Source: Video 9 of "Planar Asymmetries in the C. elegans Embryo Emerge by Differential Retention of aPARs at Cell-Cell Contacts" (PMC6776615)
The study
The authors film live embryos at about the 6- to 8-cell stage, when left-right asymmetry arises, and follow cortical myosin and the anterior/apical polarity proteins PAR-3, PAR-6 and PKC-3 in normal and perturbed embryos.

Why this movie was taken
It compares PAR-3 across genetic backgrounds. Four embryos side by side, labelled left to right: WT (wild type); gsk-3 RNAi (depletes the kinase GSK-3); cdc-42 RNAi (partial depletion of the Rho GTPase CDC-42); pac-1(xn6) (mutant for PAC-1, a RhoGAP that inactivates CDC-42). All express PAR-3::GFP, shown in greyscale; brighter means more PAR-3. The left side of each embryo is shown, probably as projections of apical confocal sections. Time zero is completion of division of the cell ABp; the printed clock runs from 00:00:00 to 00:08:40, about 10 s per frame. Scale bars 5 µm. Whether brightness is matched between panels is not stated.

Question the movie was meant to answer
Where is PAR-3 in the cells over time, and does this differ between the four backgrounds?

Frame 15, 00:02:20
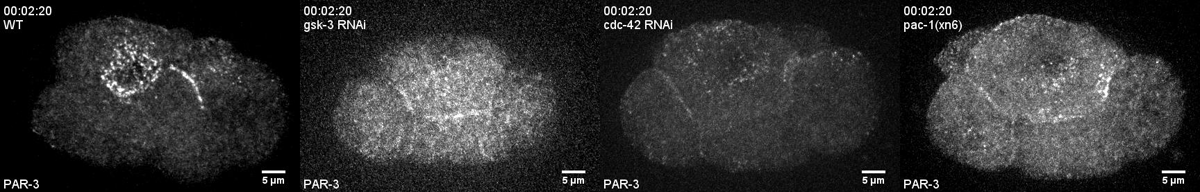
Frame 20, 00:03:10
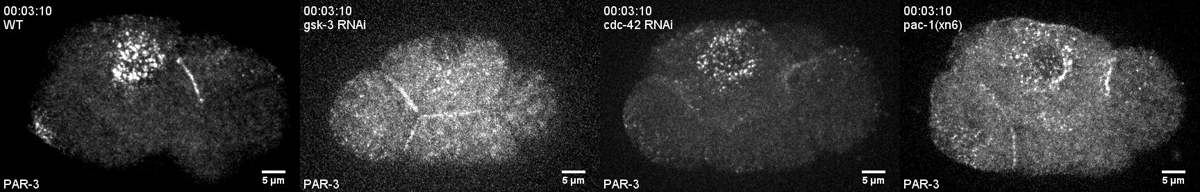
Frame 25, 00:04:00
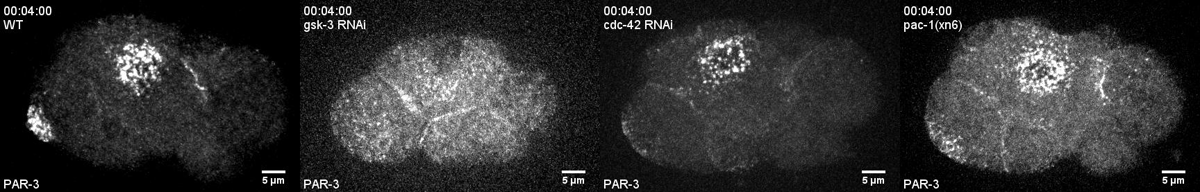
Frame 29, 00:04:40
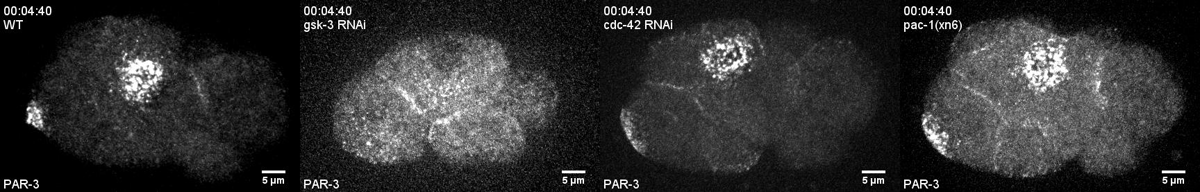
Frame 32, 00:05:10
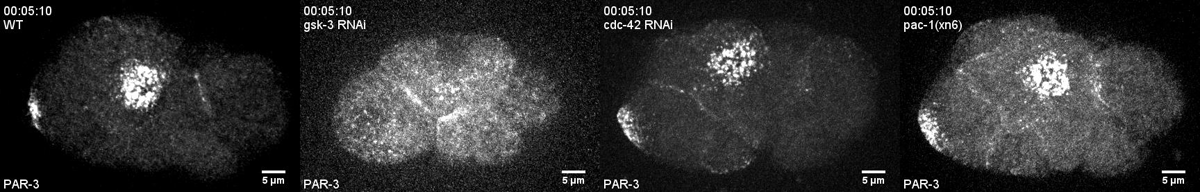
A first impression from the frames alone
With GSK-3 depleted, PAR-3 reaches contacts and makes passing surface puncta but is never gathered. Seen: lines at ABpl's contacts sharpen by about 01:40 and the anterior line lasts to the end, whereas sparse surface puncta on ABal and ABpl appear around 03:40-06:00 and fade with no patch. This separates membrane recruitment and clustering from gathering. Inference: inward cortical flow is missing or misdirected toward contacts, or clusters stay too small to be carried. The panel is noisy and the embryo looks smaller, so focus, gain and health matter.

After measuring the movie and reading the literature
Without GSK-3, PAR-3 forms no central patch
In worm embryos short of the kinase GSK-3, the polarity protein PAR-3 reaches some cell contacts and makes scattered dots on the cell surface but forms no dense central patch, which the source paper already shows, measures and models.

First, what could not be shown. Whether PAR-3 dots drift inward in the gsk-3 RNAi embryo is undecided: my displacement test did not reliably detect convergence in panels where a patch plainly forms, and gave gsk-3 the same value as cdc-42 RNAi early on. No myosin channel, rescue or second gsk-3 PAR-3 movie is available.

What is seen comes from one gsk-3 embryo. In wild type, PAR-3 on the surface of ABpl becomes a dense patch by about 3 minutes after ABp divides; the cdc-42 RNAi and pac-1 embryos follow. In the gsk-3 embryo no patch forms in any of 53 frames: no bright spot has more than 4 neighbours within 18 px, against 7-23 in the other three panels from frame 20. Adding gsk-3-level noise leaves the WT and cdc-42 patches obvious; in pac-1 the patch stays visible but peak counts then overlap gsk-3 values.

PAR-3 nevertheless reaches membranes. A line at the ABal-ABpl contact exceeds control rows by frame 11 (01:40) and persists; a ventral line appears, weakens after about frame 35 and partly returns. Surface dots are real: ABal spots rise from 5-12 to 20-28 near frames 30-32, with at most 5 dark control spots. Two corrections apply. Dots fade in ABal but persist or increase in ABpl. And ABpl dots bunch weakly in frames 28-36 (z -2.4, one of five windows), so 'never gathered' should read 'no dense patch'.

The likeliest cause, untested here, is loss of inward cortical flow. In the one gsk-3 myosin movie, myosin lingers at contacts, then scatters without a ring or PAR-6 patch; the authors report lost flow and raised contact myosin. Against flow as the whole answer, cdc-42 RNAi is said to reduce flow similarly yet keeps its PAR-3 patch, and one gsk-3 figure shows transient myosin focusing. Reduced PAR-3 clustering thus remains possible. Small clusters failing to ride flow is weakened by zygote work (PMC10238861).

The finding is in the source paper: contact lines, puncta and missing patch in Figure 4, measurements in Figure 5D,G, scattered dots in the Figure 8 model, and a time series with puncta in ABal and ABpl in Figure S5B. Only the puncta time course is added, from one embryo. Low score.

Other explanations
1. Less PAR-3 binds or clusters at the cortex, independent of flow (about 15% as main cause, 40% as contributor). For: fewer bright peaks overall (gsk-3 4-15 vs 41-110 per frame from frame 20), medial PAR-3 about a fifth to a quarter of WT (Fig. 5G), and the cdc-42 comparison above. Against: the source discusses flow and tension promoting clustering, so fewer clusters may follow from lost flow; gain is unmatched or unstated.
2. Clusters too small to be carried (about 3%). In the zygote, PAR-3 coupling to flow does not depend on oligomer size and even monomers are advected (PMC10238861). Extension to this stage is inferred. I did not measure cluster size.
3. Flow misdirected towards contacts (about 7%). For: myosin-rich contacts, and some puncta near the ventral contact in Fig. S5B at 400 s. Against: authors see retention and weak flow, not reversal. My drift test cannot decide.
4. Gain, focus or noise artefact (about 2% for the missing patch). Against: WT and cdc-42 patches survive added noise, contacts are in focus, n=5 in Fig. 5G. For: pac-1 peak counts do not survive it well.
5. Sick or delayed embryo (about 3%). The authors say AB division timing is largely normal; not tested by me.

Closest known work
PMC6776615 (source; opened): same movie and phenotype, imaged, quantified and modelled; left over is only the puncta count over time and its ABal/ABpl difference, in one embryo. PMC10238861 (opened, passages): zygote, PAR-3 coupling to flow independent of cluster size; different stage, no GSK-3; weakens the 'too small to be carried' idea. Not opened, abstracts only: PMC5563072 (PAR-3-dependent aPKC assemblies in the zygote) and PMC11383301 (PAR-3 oligomerization and feedback on recruitment in the zygote); neither abstract opening mentions GSK-3.

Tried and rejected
Single-frame peaks at 4.5 sd: too strict for gsk-3 puncta; replaced by fixed-threshold 2-frame detection with dark-peak control. Drift and convergence by correlation: failed the positive control, so withdrawn as evidence of absent flow. Myosin block correlation: too weak. Noise as cause of the missing patch: rejected for WT and cdc-42 panels, less clear by peak count for pac-1. Posterior-contact box: includes cell edge, discarded. Searches for other GSK-3 work on PAR-3 or cortical flow at this stage returned only the source paper; broader searches (23, 24, 30) added zygote work only.

